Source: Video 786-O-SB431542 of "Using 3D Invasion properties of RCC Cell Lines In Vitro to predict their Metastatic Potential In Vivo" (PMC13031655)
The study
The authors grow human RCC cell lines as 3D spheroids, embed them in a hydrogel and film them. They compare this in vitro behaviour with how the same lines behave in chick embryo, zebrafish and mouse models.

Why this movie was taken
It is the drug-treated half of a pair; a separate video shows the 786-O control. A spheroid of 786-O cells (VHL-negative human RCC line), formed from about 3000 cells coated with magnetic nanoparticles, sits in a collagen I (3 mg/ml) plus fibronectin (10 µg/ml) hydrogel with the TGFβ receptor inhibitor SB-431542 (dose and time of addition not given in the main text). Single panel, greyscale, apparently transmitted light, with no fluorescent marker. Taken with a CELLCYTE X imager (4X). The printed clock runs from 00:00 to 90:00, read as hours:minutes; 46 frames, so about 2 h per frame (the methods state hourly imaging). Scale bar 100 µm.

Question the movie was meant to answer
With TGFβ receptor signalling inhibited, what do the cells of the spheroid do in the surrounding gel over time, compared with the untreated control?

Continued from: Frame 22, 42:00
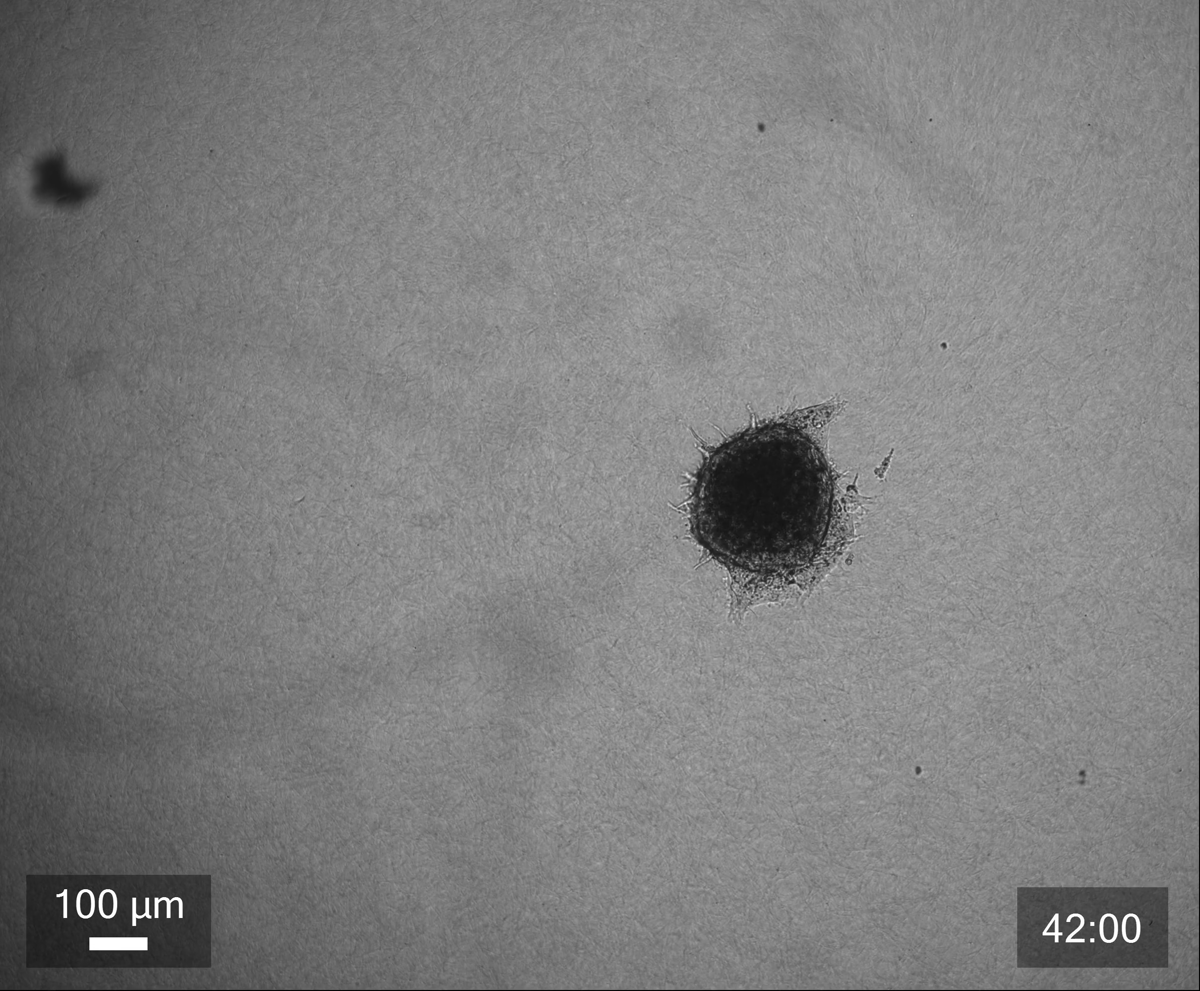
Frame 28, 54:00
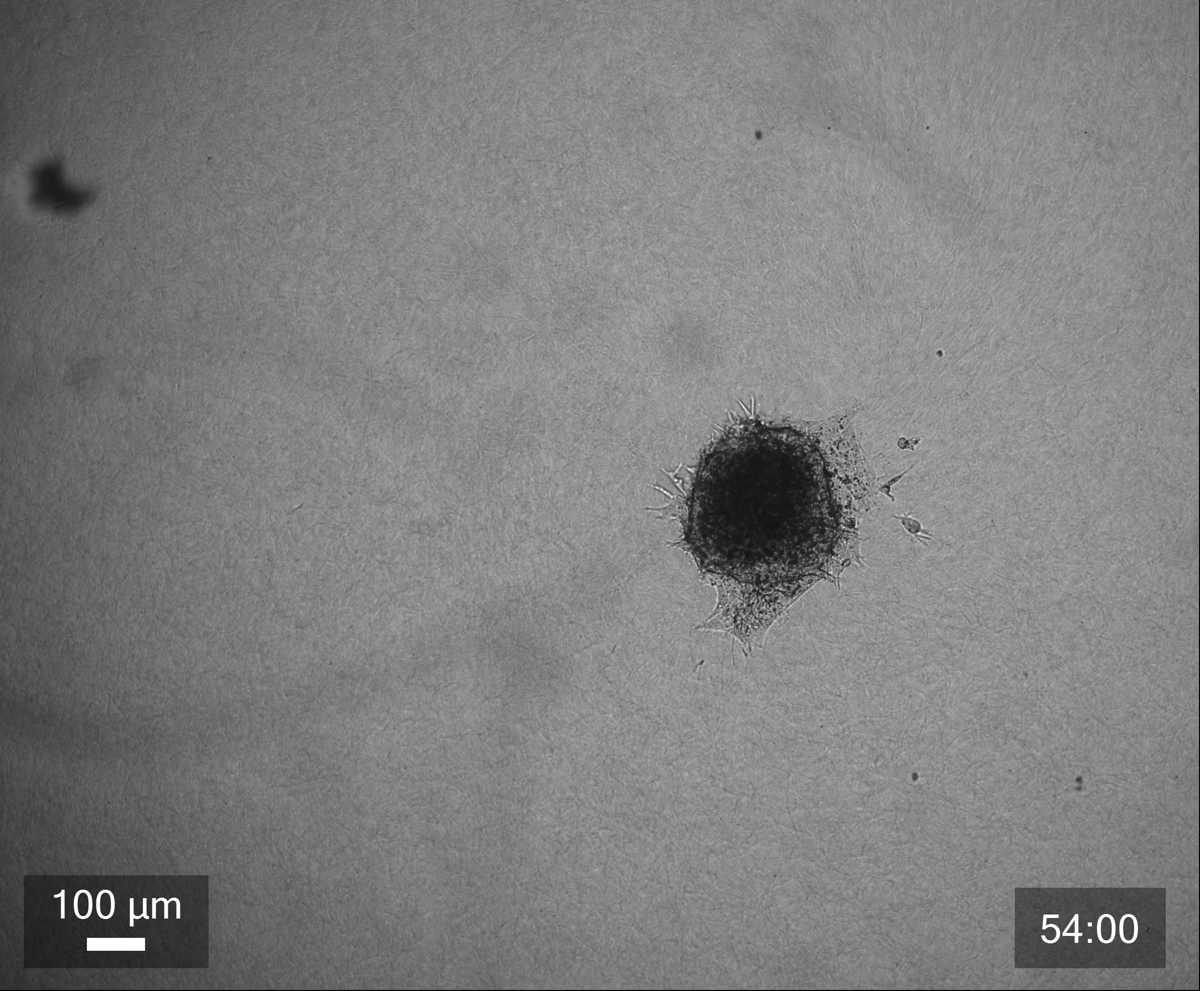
The 786-O spheroid now sheds single cells while still invading as sheets, so ALK5 inhibition does not prevent detachment. The body released by 42:00 rounds up by 46:00, stretches again at 50:00 to 52:00, and by 54:00 is compact about 120 µm from the core, with a small lobed body beside it. Such shape changes make a torn-off process unlikely. A second body moves out from the same flank, and a third leaves the sheet edge beside it at 50:00, rounds up by 52:00 and by 54:00 extends forked processes away from the spheroid, about 130 µm out. Contraction after rear release probably explains the rounding; no clear division is seen, though the small lobed body could be a pinched-off fragment.

The lower sheet advances in cycles: its tip reaches about 120 µm at 46:00, is some 30 µm shorter at 50:00, then advances again. A thin body stays beyond it from 48:00, near where the tip had been, perhaps a fragment. The sheet's concave edge suggests tension between anchored points. The upper wedge becomes a broad, thin granular sheet along the shedding flank. The opposite flank raises a small wedge at 48:00 to 52:00 that falls back to spikes, up to 60 µm long, by 54:00. Its cells still have not left.

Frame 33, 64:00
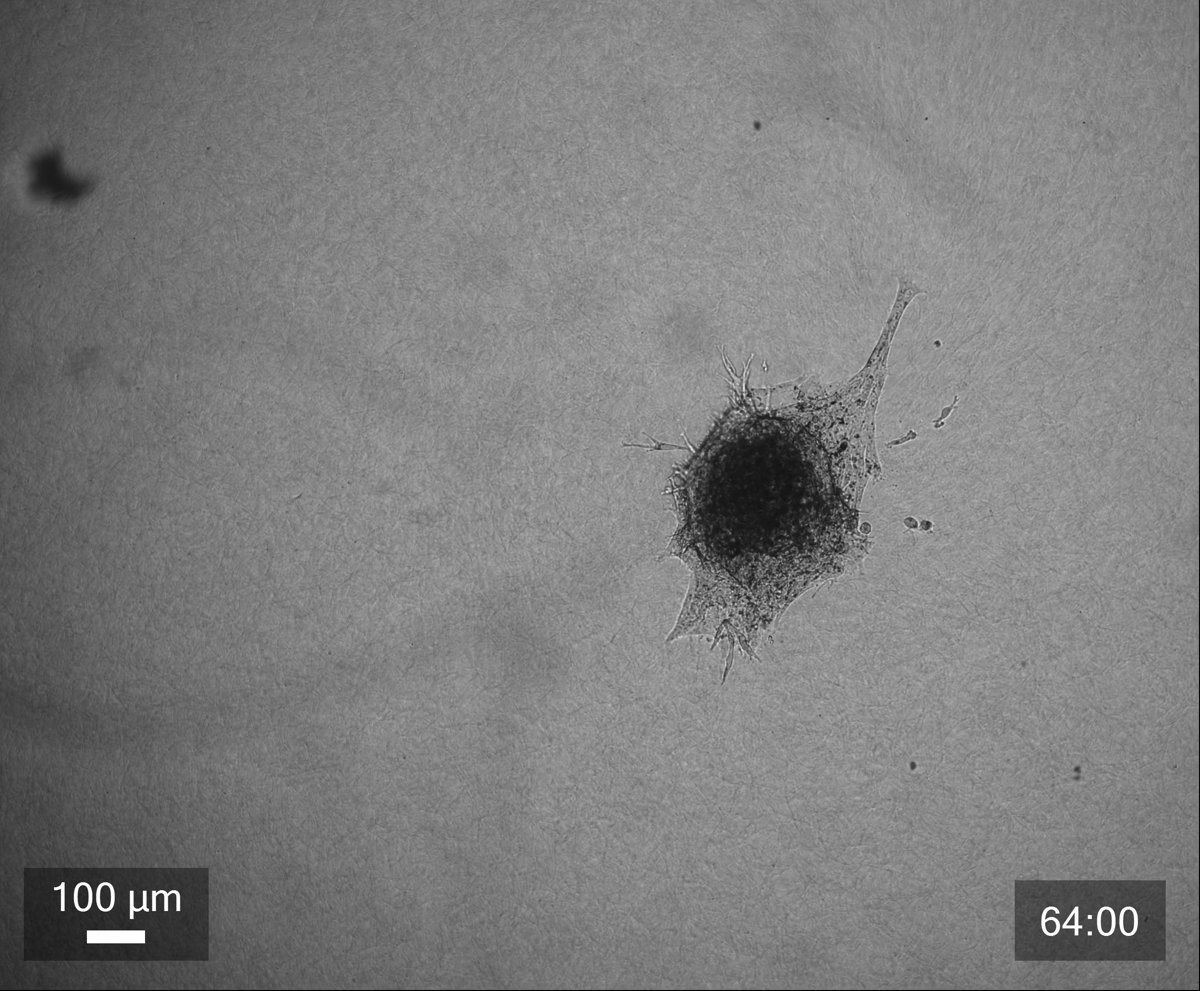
The 786-O cells invade much faster under ALK5 inhibition, now mainly as one connected strand. The upper wedge narrows as its tip advances at only about 11 µm/h until 60:00, then roughly triples that rate to 30–40 µm/h, reaching some 330 µm from the core with a splayed front. Leading cells probably grip and pull on collagen while followers stay attached, although cell borders within the strand are not visible. The lower sheet broadens between pointed anchors and the core's lower edge blurs into it, probably as cells flow outward.

Two detached cells may have divided. The forked lower cell is a pair of round bodies by 56:00. The upper one is long and forked at 60:00, a compact doublet at 62:00 and two separate spindles at 64:00; overlapping cells could look similar. The sheet meanwhile catches up with the middle cell, so detachment need not be permanent.

The quiet flank extends a branched process about 120 µm long, still attached.

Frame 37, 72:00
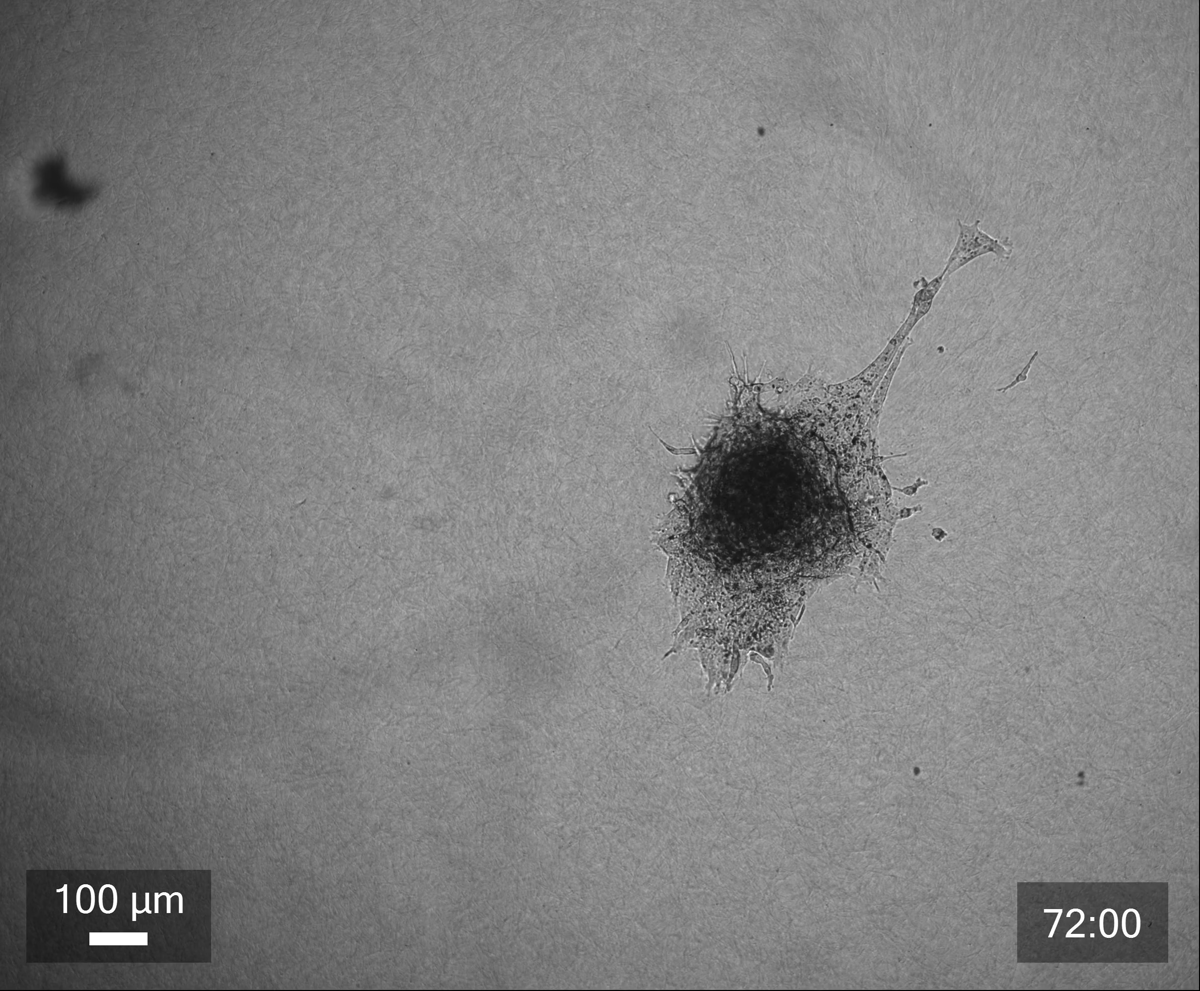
Under ALK5 inhibition the 786-O cells drive the lead strand about 500 µm from the core, advancing at 30–35 µm/h until 68:00 and then slowing to about 10 µm/h as its front fans out. By 72:00 a thin neck separates this fan from a thickened, probably cell-rich stretch carrying small rounded bumps. Leading cells may be pulling ahead of their followers, but the strand has not broken.

The two spindles that separated by 64:00 take opposite fates. One migrates outward at about 18 µm/h, while the other apparently rejoins the sheet by 66:00. The lower pair overlaps as one forked body by 68:00 and is two separate bodies at 70:00, consistent with two cells. By 72:00 one meets the sheet edge, which has itself advanced about 50 µm there, and the other stays compact.

The lower sheet widens and fills in although its tip barely advances. The quiet flank's long process retracts by roughly half, while a thin fringe forms below it, so spreading there is turning collective.

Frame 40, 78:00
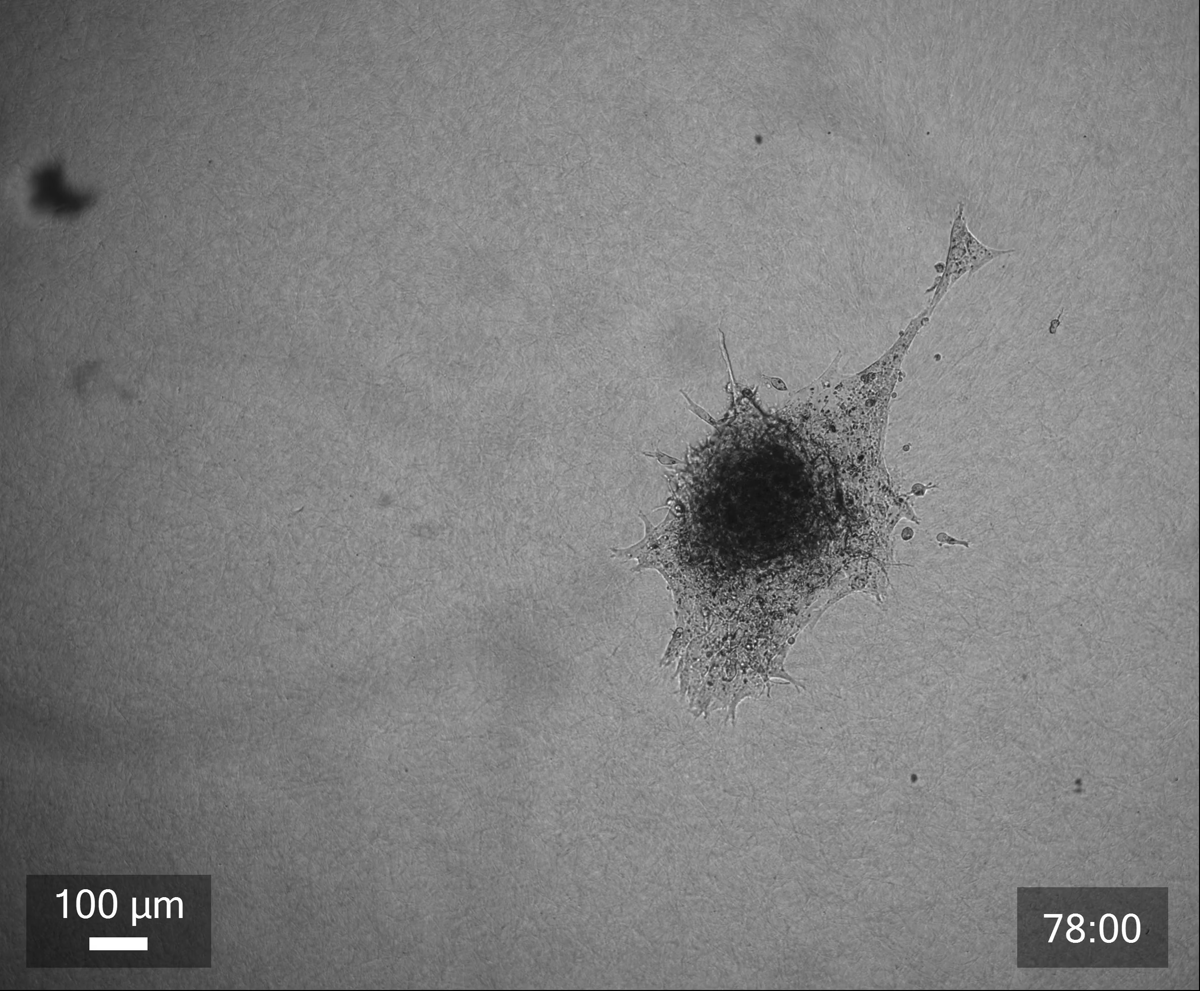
Under ALK5 inhibition, the 786-O cells now shift from extending the lead strand to reinforcing it and spreading elsewhere. The front gains only about 20–45 µm in six hours and sharpens into a triangle with two pointed tips. The bumpy, cell-rich stretch moves into the back of this front by 76:00, so followers are joining the leaders rather than being left behind, as I had suggested. The strand stays continuous, and its broader base suggests more cells are feeding in.

The formerly quiet flank's fringe becomes a forked wedge some 65 µm further out, and the lower sheet advances about 35 µm. A spindle cell appears off the upper sheet's edge by 76:00, although an unfocused link is possible.

The outermost lone cell keeps about 19 µm/h while alternating between long and compact shapes, as expected if it grips ahead, contracts and frees its rear. Two forked cells at the sheet edge round up by 74:00 and one sits clear by 78:00, so contact with the sheet is reversible.

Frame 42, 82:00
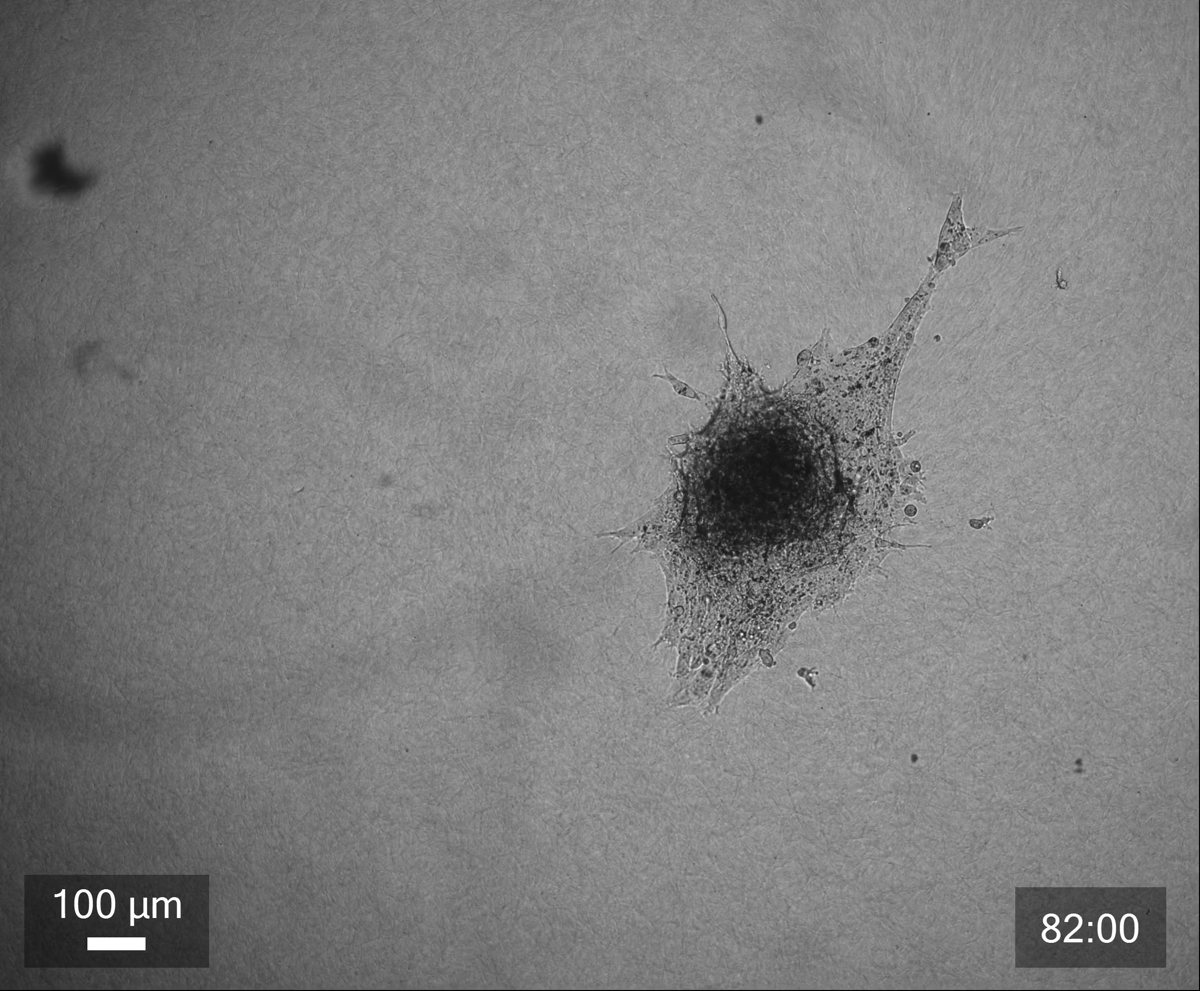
Under ALK5 inhibition, the 786-O cells now trade strand extension for sheet filling and further single-cell release. Relative to the gel, the lead strand's side tip gains only about 15 µm while its other tip draws back by a similar amount. Its neck thickens, so followers probably keep feeding in behind a stalled front. The lower sheet's concave edge fills in and its spikes there are lost, although its farthest tip hardly moves.

One spiky edge cell apparently pulls off the lower sheet after 80:00 and lies about 45 µm away as a compact, lobed body, suggesting contraction after rear release. On the formerly quiet flank, a spindle cell moves about 35 µm outward and is nearly free, though a thin link to the rim remains possible. The spindle off the upper sheet rounds up and apparently rejoins it.

Free cells differ: one off the shedding flank migrates about 50 µm, the outermost slows to about 12 µm/h, and two rounded ones barely move.

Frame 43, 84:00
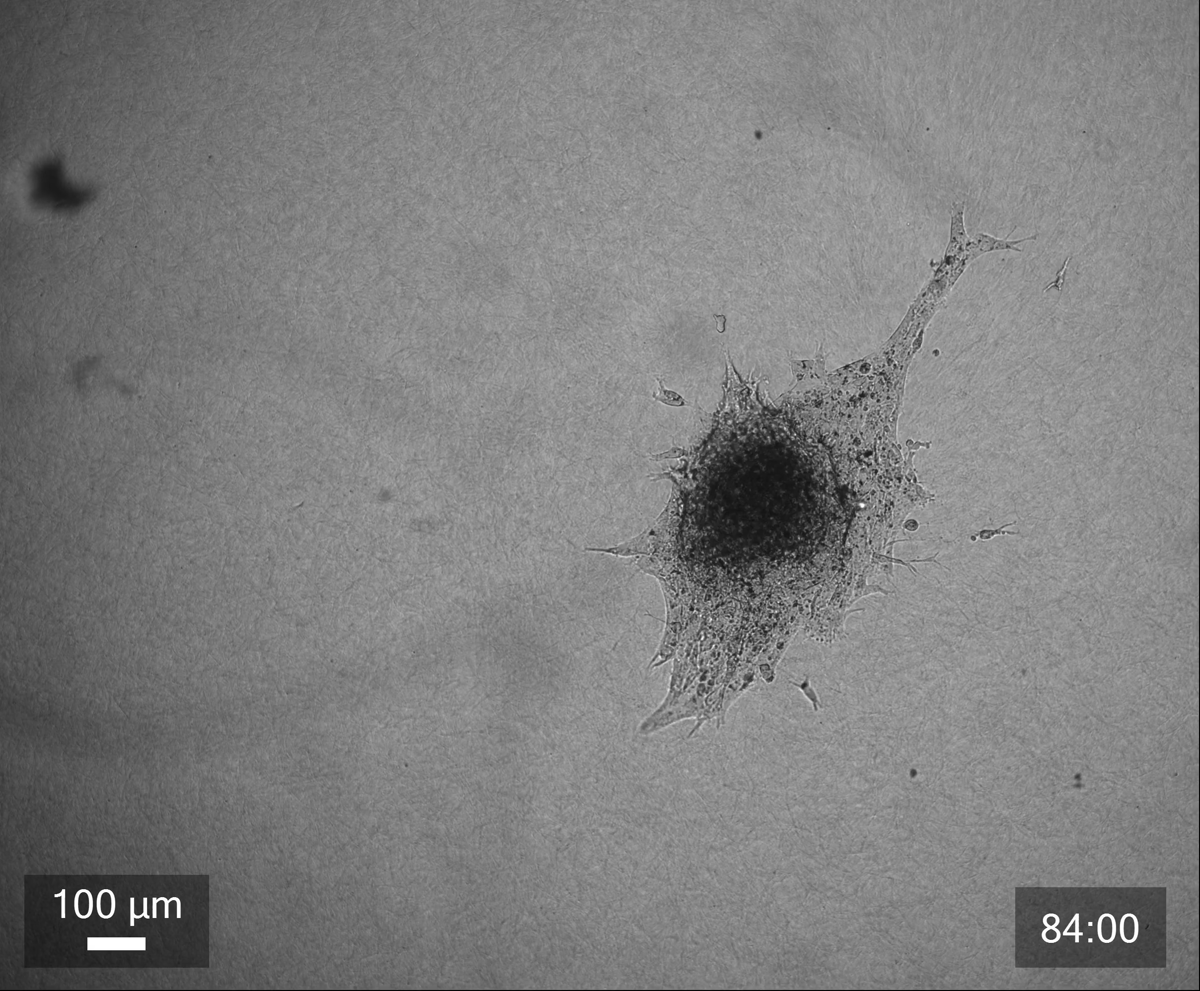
Under ALK5 inhibition, the 786-O cells now re-extend the lower sheet while more single cells come free. Part of the sheet's front merges into one broad pointed tip, which advances about 50 µm outward and sideways relative to the gel. The lead strand's side tip gains only about 25 µm, but its front narrows to a fork as its neck thickens, so cells are probably evening out along it.

On the formerly quiet flank, the spindle cell now lies clear of the rim, with at most a faint trailing thread. Nearby, the longest process disappears, leaving a small isolated body near its former outer part: a thin cell that released its rear and contracted, or a broken-off fragment.

Two compact free cells re-elongate and fork, yet only the one off the shedding flank shifts noticeably, so elongation need not mean travel. That cell leaves a round body about 10 µm wide at its rear, perhaps a fragment shed as the rear let go. The rounded cell on the upper sheet's edge is replaced by a flat, square-edged extension, probably by respreading, while another on the shedding flank stays round and still.

